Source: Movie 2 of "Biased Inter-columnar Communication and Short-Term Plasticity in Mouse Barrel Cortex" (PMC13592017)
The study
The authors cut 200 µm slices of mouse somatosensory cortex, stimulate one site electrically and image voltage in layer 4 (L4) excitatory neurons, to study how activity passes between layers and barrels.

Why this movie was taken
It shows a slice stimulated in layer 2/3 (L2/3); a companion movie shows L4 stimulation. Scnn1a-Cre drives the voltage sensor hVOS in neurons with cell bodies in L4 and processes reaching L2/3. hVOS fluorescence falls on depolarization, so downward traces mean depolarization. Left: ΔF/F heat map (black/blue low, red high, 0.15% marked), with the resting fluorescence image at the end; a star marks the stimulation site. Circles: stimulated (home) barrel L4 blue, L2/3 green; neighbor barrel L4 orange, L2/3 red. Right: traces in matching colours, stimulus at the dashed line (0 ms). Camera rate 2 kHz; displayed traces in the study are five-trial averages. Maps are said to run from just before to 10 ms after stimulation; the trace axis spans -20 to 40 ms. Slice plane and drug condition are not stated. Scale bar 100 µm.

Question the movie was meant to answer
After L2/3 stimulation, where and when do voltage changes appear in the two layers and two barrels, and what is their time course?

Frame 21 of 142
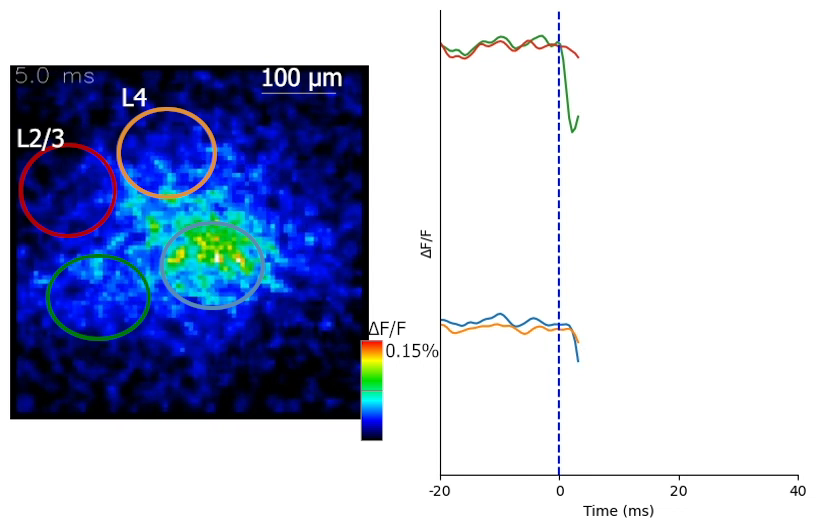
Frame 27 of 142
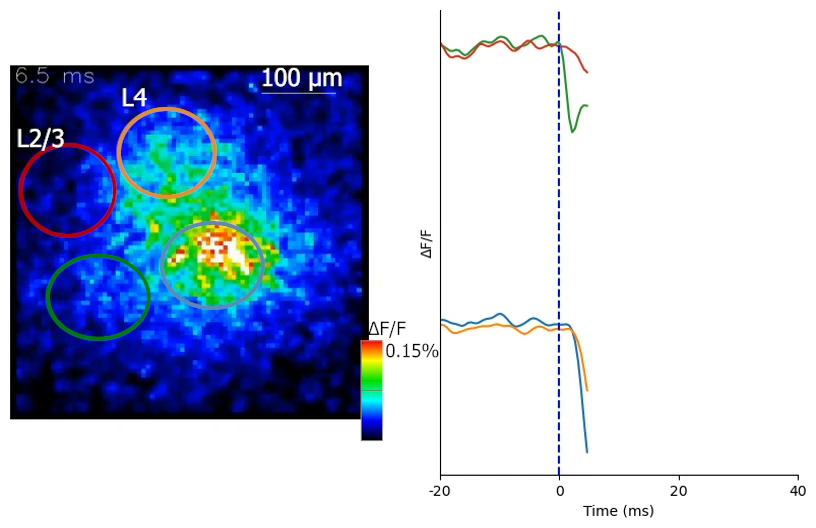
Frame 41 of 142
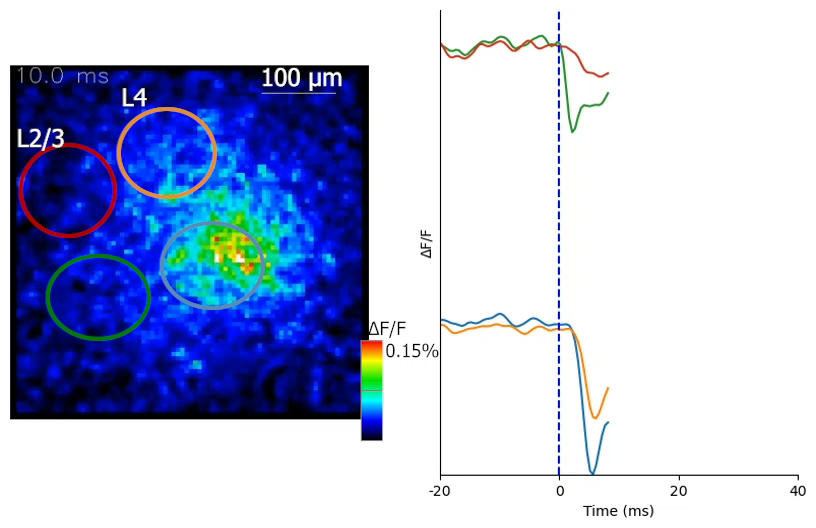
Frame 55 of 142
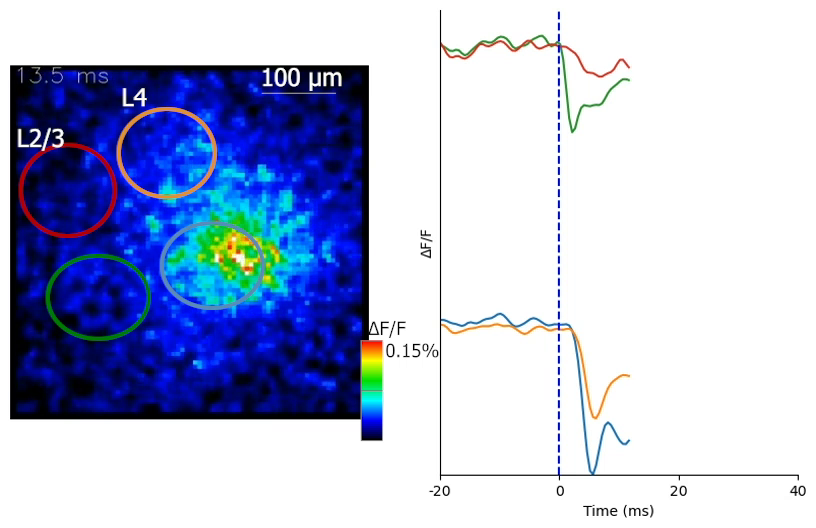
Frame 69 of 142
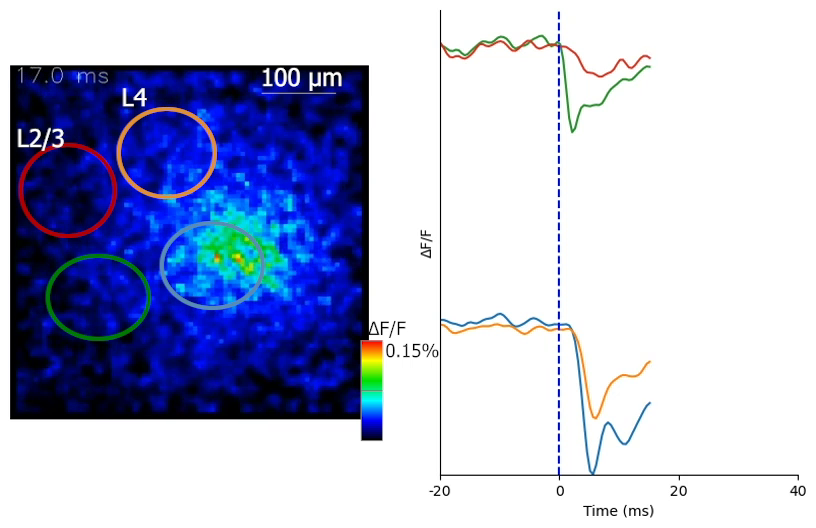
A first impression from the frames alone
Home L4 depolarizes a second time, about 5.5 ms after the first crest, with its centre moved deeper. Frames: the home L4 trace recovers until about 8 ms, falls again to a trough near 11 ms at about four-fifths of the first drop, then recovers without a third phase. On the map the deep core regains white-level signal (frames 45-54), while the L2/3-facing half stays dim. The second core sits toward the deep edge of the barrel and partly outside the circle, off the brightest resting label, so it is not simply the region with most sensor. Inference: a single echo in a different subset of cells could come from recurrent L4 synapses, return input from deeper layers, or fast inhibition that ends the first phase mainly in upper L4. The background does not predict two phases.

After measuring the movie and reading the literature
Second depolarization sits deeper in the stimulated barrel
In one mouse barrel-cortex slice, a shock to the upper layers depolarized layer 4 of the stimulated barrel twice about 5.5 ms apart; the authors already report and explain such double responses, but the movie also shows that here the second crest was limited to the deep half of that barrel.

No drug test, single trials or second L2/3-stimulated slice exists for this recording, so what follows describes one averaged event and its cause is inferred.

When the upper layers are shocked, layer 4 of the stimulated barrel depolarizes, partly recovers and depolarizes again. The home trace crests at 5.5 ms, recovers until 8.25 ms and crests again at 11.0 ms at 0.81 of the first amplitude. That re-depolarization (20.5 px) exceeds every baseline excursion of equal length (maximum 11.9), while the other three regions all recover.

The maps show where it happens. In 30-um blocks, 11 of 11 in the deep home barrel rise again above a threshold set by 106 quiet blocks, against 0 of 9 in the superficial home barrel, 0 of 34 on the deep side toward the neighbor, 0 of 39 on the opposite side, and 1 of 17 below layer 4. Deep in the barrel the second crest matches or slightly exceeds the first; superficially only a remnant persists. Clipping does not explain this. Single-peaked responses put through 76 simulated filterings rebound by at most 0.078 of peak, against 0.135 observed, and the companion movie shows no second home crest.

Some measurements narrow the claim. Much of the centroid shift reflects fading of the superficial signal. Late persistence also grows with depth in the neighbor column, although no second crest forms there. The deep zone is still brightly labelled and had a full first response, so a different set of cells is not shown.

The first reader's view that two phases were unexpected does not survive the paper. The authors report biphasic responses to L2/3 stimulation and describe this movie as antidromic arrival followed by a second synaptic wave; their preprint says AMPA-receptor blockade removed the second component. I accept antidromic then synaptic at about 75%.

What I did not find in the text is the depth restriction, or that the neighbor lacks the second crest here. The caption ties biphasic responses to inter-barrel pathways; this example fits a within-column source better. Recurrent layer 4 excitation is my leading candidate. Direct layer 2/3 synapses, infragranular return and superficial inhibition remain open. Only extended Fig. 7-1 could be viewed; other figures were refused, so Figs 4-6 might show the shift. The finding is a modest, unreplicated spatial addition to a reported effect. Depth-time plots of the authors' L2/3 recordings, with and without NBQX, would settle it.

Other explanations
1. Recurrent L4 excitation, about 35% as source of the second crest. For: inside lower L4; 1 of 17 blocks below L4 cross threshold. Against: the superficial half also had a strong first crest (0.53-0.72) but 0 of 9 blocks rebound.
2. Direct L2/3-to-L4 synapses (authors' reading), about 25%. For: their NBQX data. Against: no second crest in the neighbor.
3. Return input from L5/L6, about 20%. For: deep bias; weak positive contrast to +160 um (mean 0.044) and ratio above 1 there. Against: mostly below threshold; scattered light would look the same; those cells are unlabelled.
4. Inhibition cutting a notch in one long depolarization, more strongly superficially, about 15-20%. For: authors infer feedforward inhibition from NBQX; deep-biased persistence also occurs in the neighbor. Against: the superficial zone does not show a notch followed by return.
5. Filtering, ripple, clipping or splicing, under 4%. 76 simulated filterings of single-peaked responses gave at most 0.078 rebound/peak (8th-order causal 150 Hz; nearly all others below 0.01) against 0.135 observed, and a filter would not be depth-specific; the real filter settings are unknown. Movie 1 shows no second hump.
6. A different subset of cells (first reader): not shown. The same deep bins carry a full first crest (0.78) and second (0.79).

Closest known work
Nearest: PMC13592017 (source, opened). Same: antidromic then synaptic double response, stated for this movie. Left as new: the second crest is confined to the deep home barrel and absent in the neighbor, in 1 slice. PMC12637616 (preprint, opened by keyword): NBQX removed the second component; same gap. PMC3907706 (opened by keyword): dye imaging of separate granular and infragranular responses to thalamic stimulation; differs in stimulus, and the passages read show no second crest moving deeper in L4. PMC3394394 (review, opened by keyword): wiring background only. PMC3464489 and PMC4413692: search abstracts only, not opened. The search was limited to open titles and abstracts.

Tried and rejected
Filter ringing: simulated and compared with Movie 1. Shared ripple: other ROIs move the opposite way. Clipping: an unclipped depth bin keeps ratio above 1. Repeated frames: maps update about every second frame, freezing at the 18 ms label after the event. Simple fading of the upper response: deep blocks truly rise again, 11 of 11. Superseded: trace scale in a check, redone; misplaced Movie 1 ROIs in a check, redone; biased max-minus-min rebound in a check, replaced in a check. Dropped: the claim that deep bias itself is home-only, because the neighbor's second/first ratio also rises with depth. Not possible: single trials, drug, a second slice.

